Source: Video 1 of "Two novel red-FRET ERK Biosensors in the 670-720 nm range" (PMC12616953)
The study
The authors build two red/far-red FRET sensors of ERK kinase activity, REKAR67 and REKAR76, and compare them with the cyan/yellow sensor EKAREN4 in live human mammary epithelial MCF-10A cells.

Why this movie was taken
It is part of the validation of REKAR67. The cells express both REKAR67 and EKAREN4, localized to the nucleus; only REKAR67 is shown. Pseudo-colour is the ratio of the miRFP670nano3 (donor) and FRET720 channels; in the matching figure white means low FRET and red means high FRET. Colour bar 0.4 to 0.8. Single panel, 20x objective, one image every 6 min; printed clock 0.1 to 8.1 h. EGF (100 ng/mL) is added at 30 min; the MEK inhibitor PD-0325901 and the EGFR inhibitor gefitinib (500 nM each, "PD/Gef") are added at 2.5 h. Scale bar probably 100 µm, as in the figure made from this movie.

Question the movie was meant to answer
Does the REKAR67 signal change after each treatment, and if so in which direction, how fast, for how long, and how uniformly between cells?

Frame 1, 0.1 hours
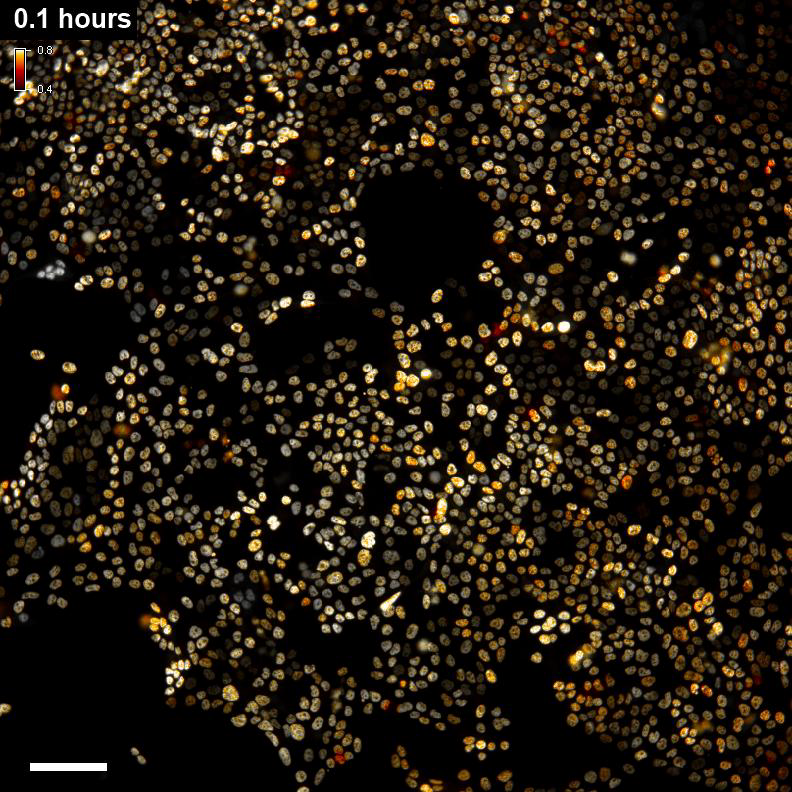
These MCF-10A mammary epithelial cells form a sheet broken by cell-free gaps, and each nucleus reports its own ERK activity through REKAR67. When EGF binds EGFR, Ras, Raf and MEK relay the signal to ERK, which enters the nucleus and phosphorylates targets controlling growth and division. In EKAR-type sensors, ERK phosphorylates a substrate peptide that then binds a neighbouring domain, drawing donor and acceptor together and raising FRET; phosphatases reverse this. The sensor therefore follows the balance between kinase and phosphatase. EGF will drive the pathway from the top, then gefitinib and PD-0325901 will block it at EGFR and MEK, testing whether the signal depends on ERK and can be reversed.

At 0.1 h, before EGF, the population looks mostly quiet: most nuclei sit toward the low-FRET end, with a scattered minority higher and more intermediate nuclei along one side of the sheet. The higher cells may be in spontaneous ERK pulses, which MCF-10A cells are known to produce, but one frame cannot separate these from fixed differences in sensor or background. Nuclei also differ in brightness, probably reflecting sensor expression rather than ERK activity. The dark spots inside them are probably nucleoli, which exclude the sensor.

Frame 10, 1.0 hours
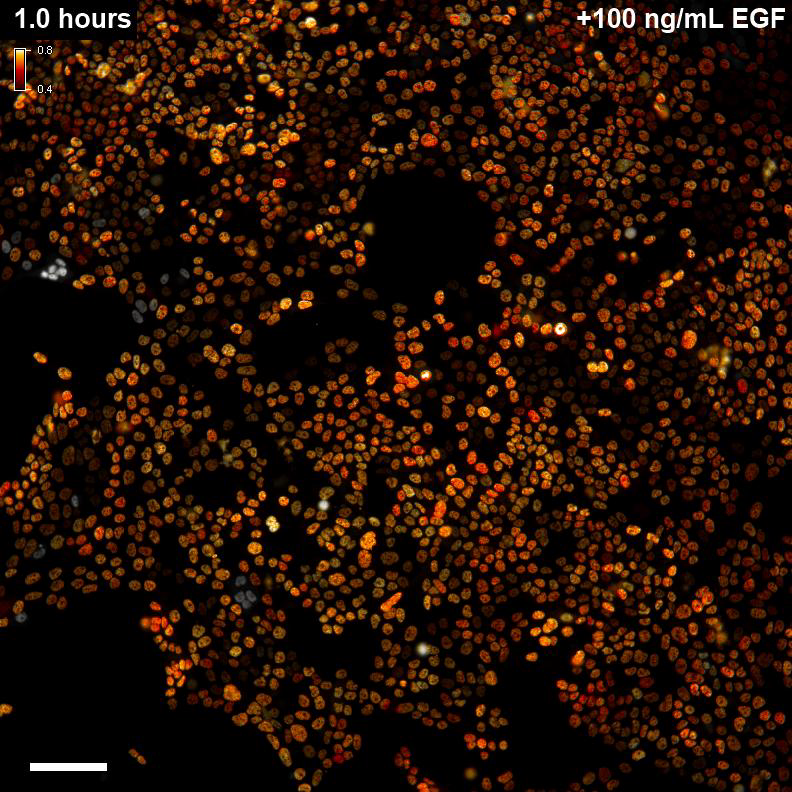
EGF has switched on ERK almost throughout the sheet, as expected when a saturating dose engages EGFR on most cells at once. The population stays near its quiet baseline through 0.6 h, then REKAR67 is high in about 98% of nuclei at 0.7 h. Ligand binding, the kinase cascade and substrate phosphorylation therefore appear within one 6-minute frame interval. FRET peaks at 0.7 to 0.8 h and is already easing by 0.9 h; at 1.0 h it remains well above baseline. In other work, such partial adaptation comes from ERK feedback on SOS and Raf, EGFR internalization and induced phosphatases; the movie cannot tell which acts here.

A few nuclei, often in small groups at the gap edges, stay low. They carry an unresponsive REKAR67 rather than lack ERK activity, perhaps as sister clones: in the companion EKAREN4 movie of the same field, two of these groups respond to EGF like their neighbours. The side of the sheet that began higher is still somewhat higher after EGF, which favours a fixed offset, such as background, over spontaneous pulses there.

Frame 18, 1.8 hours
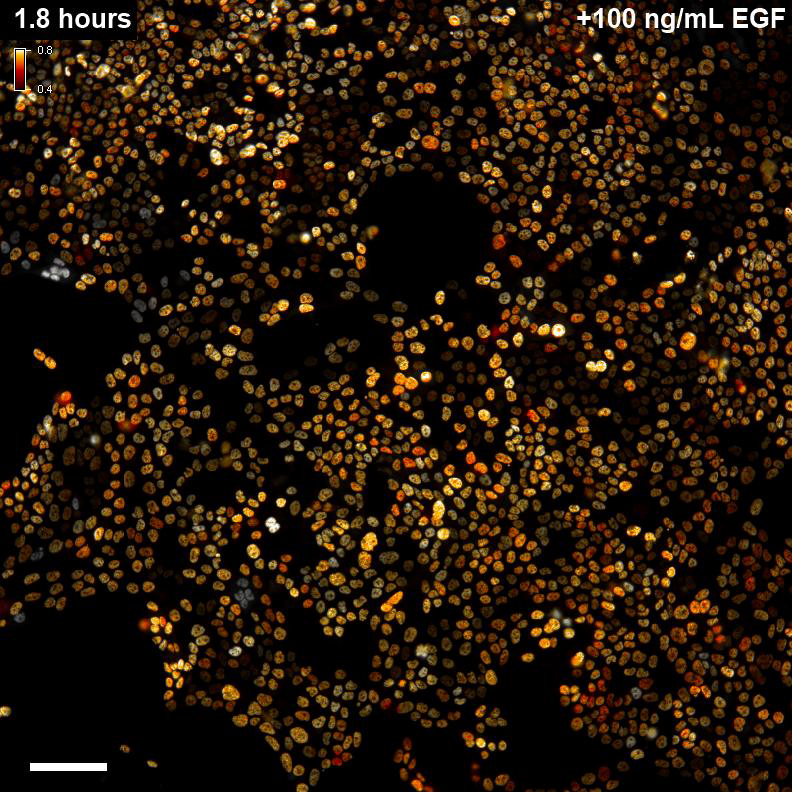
The cells are adapting to EGF: ERK-driven phosphorylation of REKAR67 is falling while the ligand is still present and before any inhibitor is added. Most nuclei lose FRET between 1.0 and about 1.4 h, then the population changes little to 1.8 h, settling at an intermediate level, lower than the early peak but mostly above the quiet baseline. Phosphatases therefore outpaced ERK for about half an hour before a new balance formed, which also shows that the sensor reverses in living cells. This delay would suit EGFR internalization or newly made phosphatases such as DUSPs, but the cause remains a guess.

The response is also less uniform than at the peak. Some nuclei fall close to baseline while neighbours stay high, probably because cells differ in receptor number or feedback strength, or have begun to pulse out of step. The low groups at the gap edges remain low, which still fits a defective sensor.

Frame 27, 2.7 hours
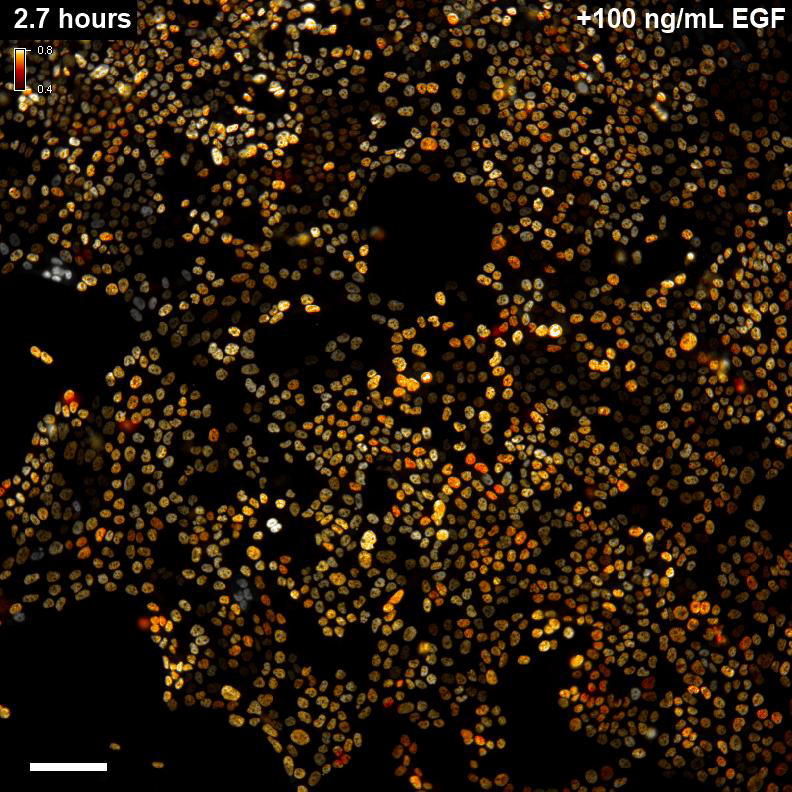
The sheet holds ERK near a sustained, EGF-supported balance that is still slowly declining. From 1.8 to 2.7 h most nuclei stay at an intermediate REKAR67 level, while the typical nucleus drifts steadily toward low FRET, far more slowly than in the first half hour of adaptation. EKAREN4 in the same field drifts the same way, so the decline belongs to the pathway rather than to this sensor. Continuing receptor signalling, probably damped by feedback, nearly matches phosphatase activity.

No abrupt sheet-wide loss of FRET has appeared by 2.7 h, and the frame is still labelled EGF alone. Although 2.5 h is the nominal time for PD/Gef, this is not yet evidence of inhibition: the drugs may have been added slightly later, or may not yet have had time to act.

Many of the highest nuclei stay high throughout and the low groups at the gap edges stay low, so part of the variation is a lasting offset. Part is not: while most nuclei drift down, a minority of roughly one in sixteen rises clearly again between 1.8 and 2.4 h, as does a similar share in EKAREN4. These cells are probably re-activating ERK out of step with their neighbours.

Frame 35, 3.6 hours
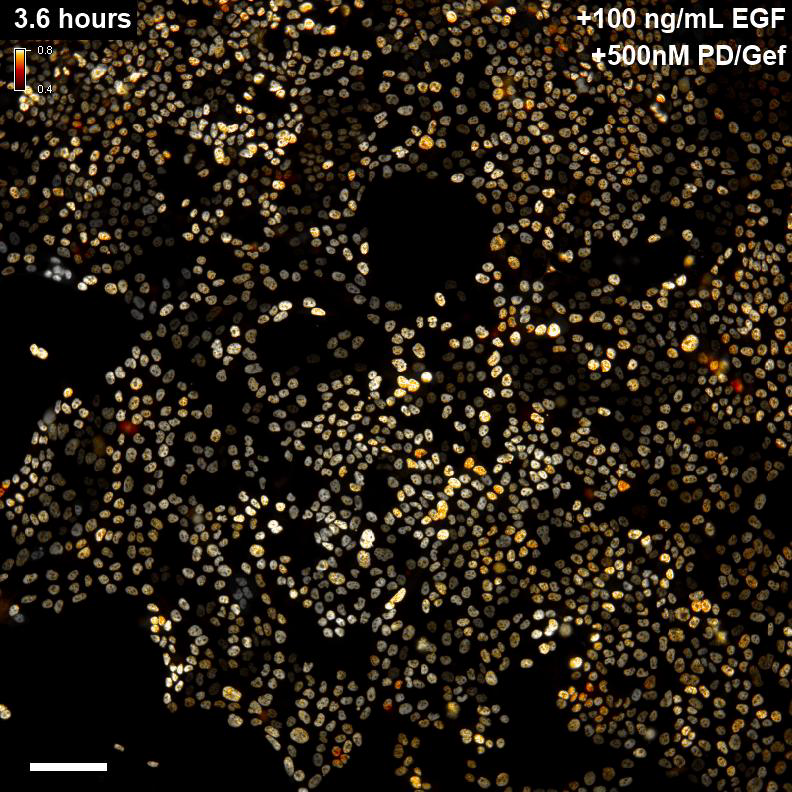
PD-0325901 and gefitinib have shut off ERK signalling, and phosphatases have stripped REKAR67 of its phosphates even though EGF is still present. The plateau persists through 2.9 h. By 3.1 h, the first view labelled PD/Gef, FRET has fallen in about 90% of nuclei, so the drugs evidently acted later than the nominal 2.5 h. A smaller decline finishes by about 3.3 h, when about 95% have fallen, and the population stays low to 3.6 h without rebound.

With MEK blocked, ERK is no longer re-phosphorylated, so existing phosphatases can inactivate it and clear the sensor within minutes. The EGF plateau therefore needed continuous EGFR–MEK input, though the combined drugs cannot show which block matters more. FRET settles slightly below its pre-EGF level, but a non-phosphorylatable REKAR67 shifts similarly in its own companion movie and EKAREN4 does not undershoot. The difference is therefore probably not basal ERK activity being removed.

The central high group falls but stays above its neighbours, as does the side that began higher, which favours an offset superimposed on real ERK activity. Meanwhile single cells, one in the central sheet by about 3.4 h and one at a gap edge by 3.6 h, lose their nuclear outline and become diffuse and round, probably entering mitosis.

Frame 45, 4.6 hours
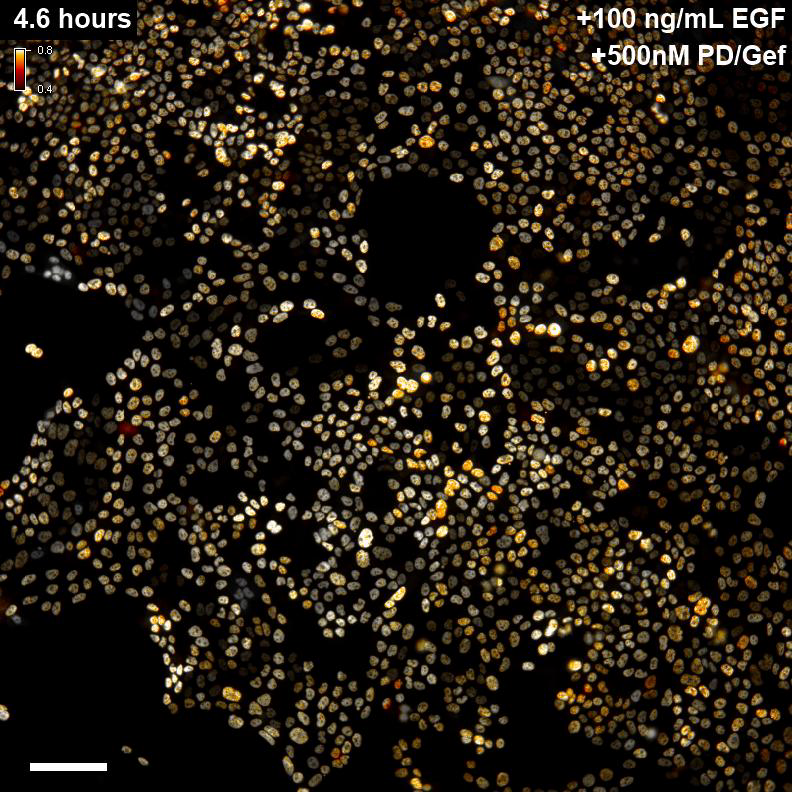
The drugs keep ERK signalling suppressed for another hour, with EGF still present. Between 3.6 and 4.6 h most nuclei stay well below their EGF-driven level, and no synchronous recovery or pulse spreads through the sheet. With little new MEK output, phosphatases still hold most of REKAR67 in its low-FRET form.

Many nuclei shift very slightly toward higher FRET by 4.6 h. This is unlikely to be ERK reactivation as feedback decays: a non-phosphorylatable REKAR67 creeps by a similar amount in its own companion movie, while EKAREN4 in these cells stays flat. Slow drift of the red sensor pair, for instance by bleaching, fits better.

Several cells pass through mitosis without ERK. In the central sheet one nucleus loses its outline by about 4.2 h and becomes a pale, diffuse, round signal, as expected when the nuclear envelope breaks down and the sensor spreads through the rounded cell. At a gap edge the cell that had rounded by 3.6 h separates into two pale bodies by about 4.4 h, and another central cell rounds at about 4.1 h and separates by 4.6 h. The cell that rounded at 3.4 h remains round. These cells were probably already committed to division when the drugs arrived.

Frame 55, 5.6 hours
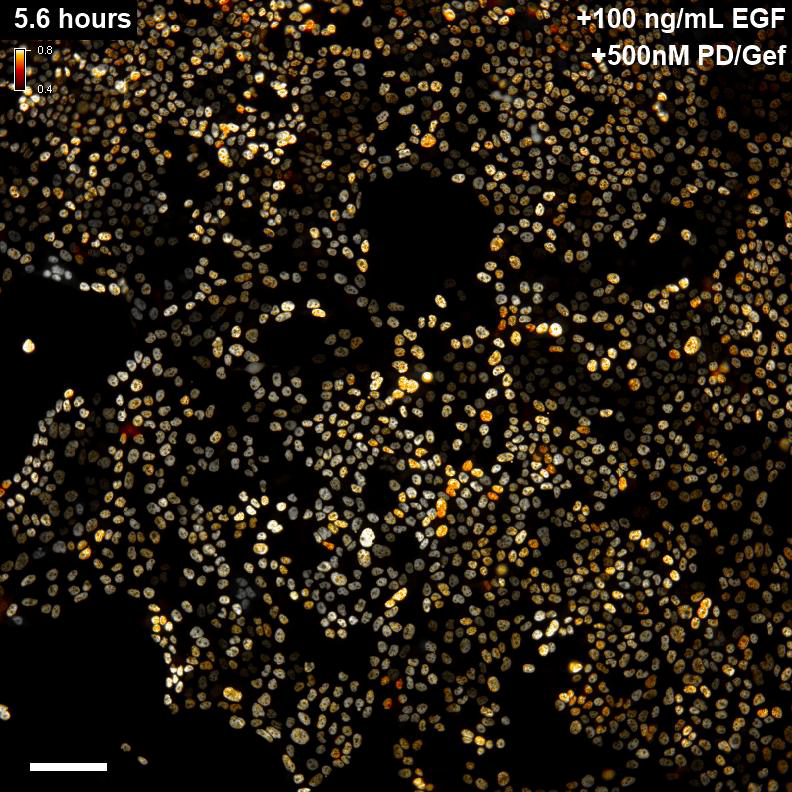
ERK signalling stays suppressed for a second full hour despite EGF. Most nuclei hold their low REKAR67 level from 4.6 to 5.6 h, with no sheet-wide rebound, so phosphatases still dominate. The slight upward creep does not continue.

Individual cells complete division. In the central sheet, the round, pale cell elongates at about 4.9 h and separates into two pale bodies by 5.0 h; from 5.1 h both turn to high FRET, and by 5.3 h they are small paired nuclei that remain high. Another central pair, which separated at about 4.6 h, turns high from about 4.9 h. These are daughter nuclei re-collecting the sensor after their envelopes re-form.

The high FRET probably reflects phosphorylation rather than refilling or background, because EKAREN4 rises in the same daughters, while daughters carrying non-phosphorylatable REKAR67 stay low in their own companion movie. Cdk1 is known to influence ERK sensors (PMC7615346), but leftover mitotic Cdk1 phosphorylation fits poorly here: in the best-followed cell REKAR67 stays low through mitosis and rises only after the daughters separate. A burst of some other kinase, or ERK briefly active despite the drugs, could explain it. The cell that rounded at about 3.4 h has still not divided.

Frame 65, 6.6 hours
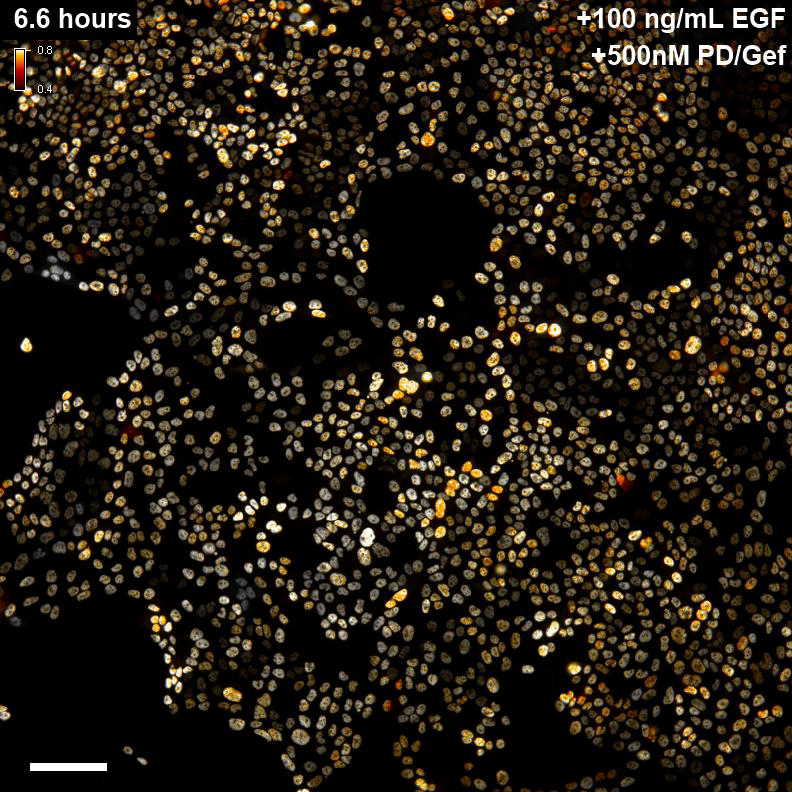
With EGFR and MEK still blocked, ERK stays suppressed for a third full hour despite EGF. Most nuclei keep their low REKAR67 level from 5.6 to 6.6 h, and no upward creep resumes.

Against this steady background, the high-FRET daughter nuclei in the central sheet fall to about their neighbours' level by roughly 6.0 h, so their phosphorylation lasted about an hour and phosphatases then removed it. This transient does not fit lasting ERK escape. Nearby, the cell that rounded at about 3.4 h is still round at 6.6 h, a mitosis of more than three hours, which may be an arrest or delay; the movie does not show whether the drugs cause it.

One cell that already had high FRET shrinks abruptly between 6.1 and 6.3 h: its nucleus condenses, the signal rises further, and sensor leaks into a diffuse patch beside it that persists to 6.6 h. Shrinkage and leakage instead of rounding suggest that it is dying, and EKAREN4 jumps at the same moment. Its signal is no longer a safe ERK readout. In other work, dying epithelial cells trigger ERK pulses in neighbours through EGFR; none appears here, as expected under these inhibitors.

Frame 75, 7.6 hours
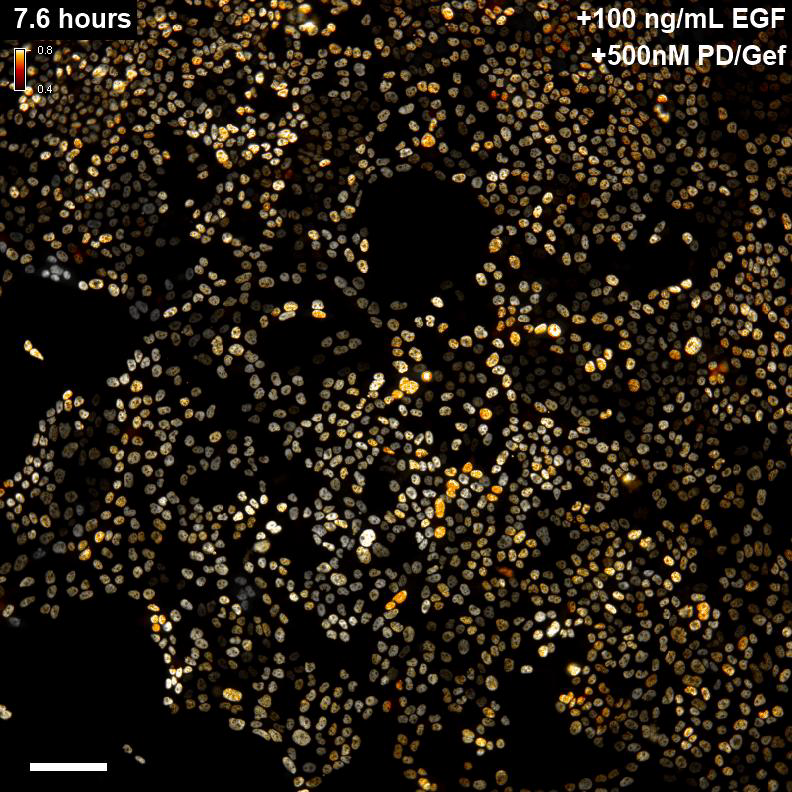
MEK and EGFR blockade still holds ERK down, now about four and a half hours after the drugs took effect and with EGF still present. Most nuclei keep their low REKAR67 level from 6.6 to 7.6 h, with no shared rebound or spreading pulse. Because the high and low groups persist, much of their difference probably lies in the sensor or background rather than in ERK.

The central cell that had stayed round since about 3.4 h finally divides, separating into two pale bodies at about 6.9 h after roughly three and a half hours in mitosis. Its daughters turn to high FRET from 7.1 to 7.2 h and stay high, repeating the post-mitotic transient. Elsewhere in the sheet another cell rounds by about 7.1 h and separates by 7.6 h. Cells can thus still enter and finish mitosis under ERK inhibition.

The leaking, condensed cell loses its high FRET between about 7.0 and 7.2 h and is a small, pale, compact spot with a faint halo by 7.6 h, consistent with death; its neighbours show no ERK pulse. In a sparse part of the sheet, one large nucleus loses its outline between 7.3 and 7.4 h and releases a paler, diffuse signal with a trailing streak. It does not round up, so rupture or death is at least as likely as mitosis.

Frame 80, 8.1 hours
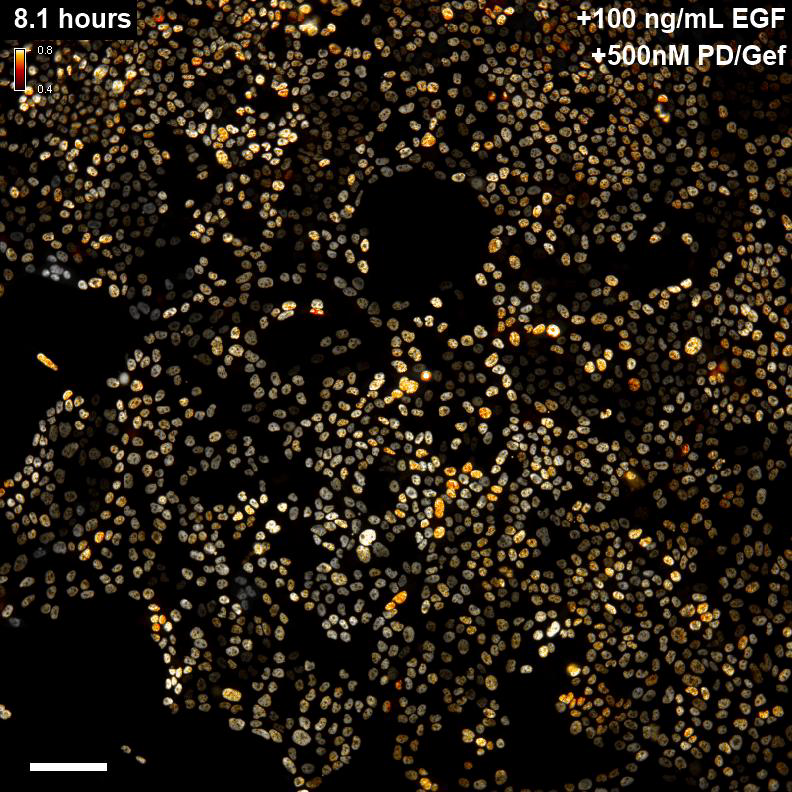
ERK stays off to the end of the movie, about five hours after the drugs took effect and with EGF still present. From 7.6 to 8.1 h nearly all nuclei keep their REKAR67 level, with no rebound or spreading pulse. Across the movie, the sensor rose within one frame interval of responding to EGF, largely adapted, held a slowly declining plateau, then fell within minutes of EGFR and MEK block and stayed low, on top of lasting cell-to-cell offsets.

Individual cells remain active. The daughters of the long mitosis are returning toward their neighbours' level by 8.1 h, and another newly separated pair near the sheet's border is high from 7.8 h. At a gap edge, one cell's signal turns pale, round and diffuse by 7.7 h and stays so, probably in mitosis; no daughters appear yet. Two isolated nuclei in the gap, already end to end, stretch into a narrow line, so cell shape and movement keep changing without appreciable ERK activity. The large nucleus that spilled its sensor breaks into uneven, speckled pieces without forming a regular pair, which favours death.

In one close pair at a gap edge, a single nucleus shrinks and rises sharply in FRET at about 8.0 h while its partner stays low. Condensation in a stressed or dying cell seems likelier than ERK escape.

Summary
EGF activates EGFR, and Ras, Raf and MEK then relay the signal to ERK. Phosphorylation of REKAR67 by ERK raises its FRET and phosphatases reverse this, so each nucleus reports the balance between them. Most MCF-10A nuclei were quiet through 0.6 h. At 0.7 h EGF had raised FRET in about 98% of nuclei. The cells then lost most of this rise with EGF still present, falling mainly between 0.9 and 1.4 h, and held a slowly declining plateau to 2.9 h while a minority of cells rose again out of step. EKAREN4 in the same field follows the same course, so the adaptation belongs to the pathway; receptor internalization, feedback or induced phosphatases could explain it. After MEK and EGFR were blocked, FRET had fallen by 3.1 h and settled by about 3.3 h, so the plateau needed continuous upstream input that existing phosphatases quickly outpaced. Most nuclei stayed low to 8.1 h. A very slight upward creep to about 4.6 h also occurs in a non-phosphorylatable REKAR67 and not in EKAREN4, so it is probably sensor drift. Cells still divided, moved and occasionally died under inhibition.

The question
REKAR67 changes after both treatments, in opposite directions. FRET rises within a single 6-minute interval (0.6 to 0.7 h), peaks at 0.7 to 0.8 h, eases mainly by 1.4 h and stays above baseline to 2.9 h. Read approximately from the colour bar, the typical donor/FRET ratio falls from about 0.78 to 0.66, then returns to about 0.75. FRET drops between 2.9 and 3.1 h after PD/Gef, finishes falling by 3.3 h and stays low for five hours. About 98% of nuclei respond to EGF and about 95% to the drugs, but amplitude and baseline vary. The non-phosphorylatable REKAR67 shows no comparable rise or fall in its own companion movie, so the response needs the phosphorylation site. Exact latency stays uncertain because the addition times are not resolved; drug action apparently came after the nominal 2.5 h. The movie cannot separate MEK from EGFR dependence.

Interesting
Small groups of nuclei at the gap edges stay at low FRET throughout. EKAREN4 in two of these groups responds to EGF and to the drugs, so their ERK works and their REKAR67 does not (high confidence). They may be clones with a rearranged or damaged sensor; sequencing the sensor from sorted cells would test this.

Newborn nuclei show high FRET for about an hour despite MEK block, in the central sheet from 5.1 to about 6.0 h and again after later divisions. EKAREN4 rises too, and daughters with non-phosphorylatable REKAR67 stay low in their own companion movie, so phosphorylation is likely. Cdk1 influences other ERK sensors (PMC7615346), but in the best-followed cell the rise follows daughter separation rather than mitosis itself. Phospho-ERK staining of fresh daughters, with ERK and CDK inhibitors added at anaphase, would identify the kinase.

One central cell stays round from about 3.4 to 6.9 h before dividing, while others in the movie take under an hour. This may be a delay caused by the drugs or a spontaneous mitotic arrest; one cell cannot decide. A chromosome label, with and without each inhibitor, would test it.

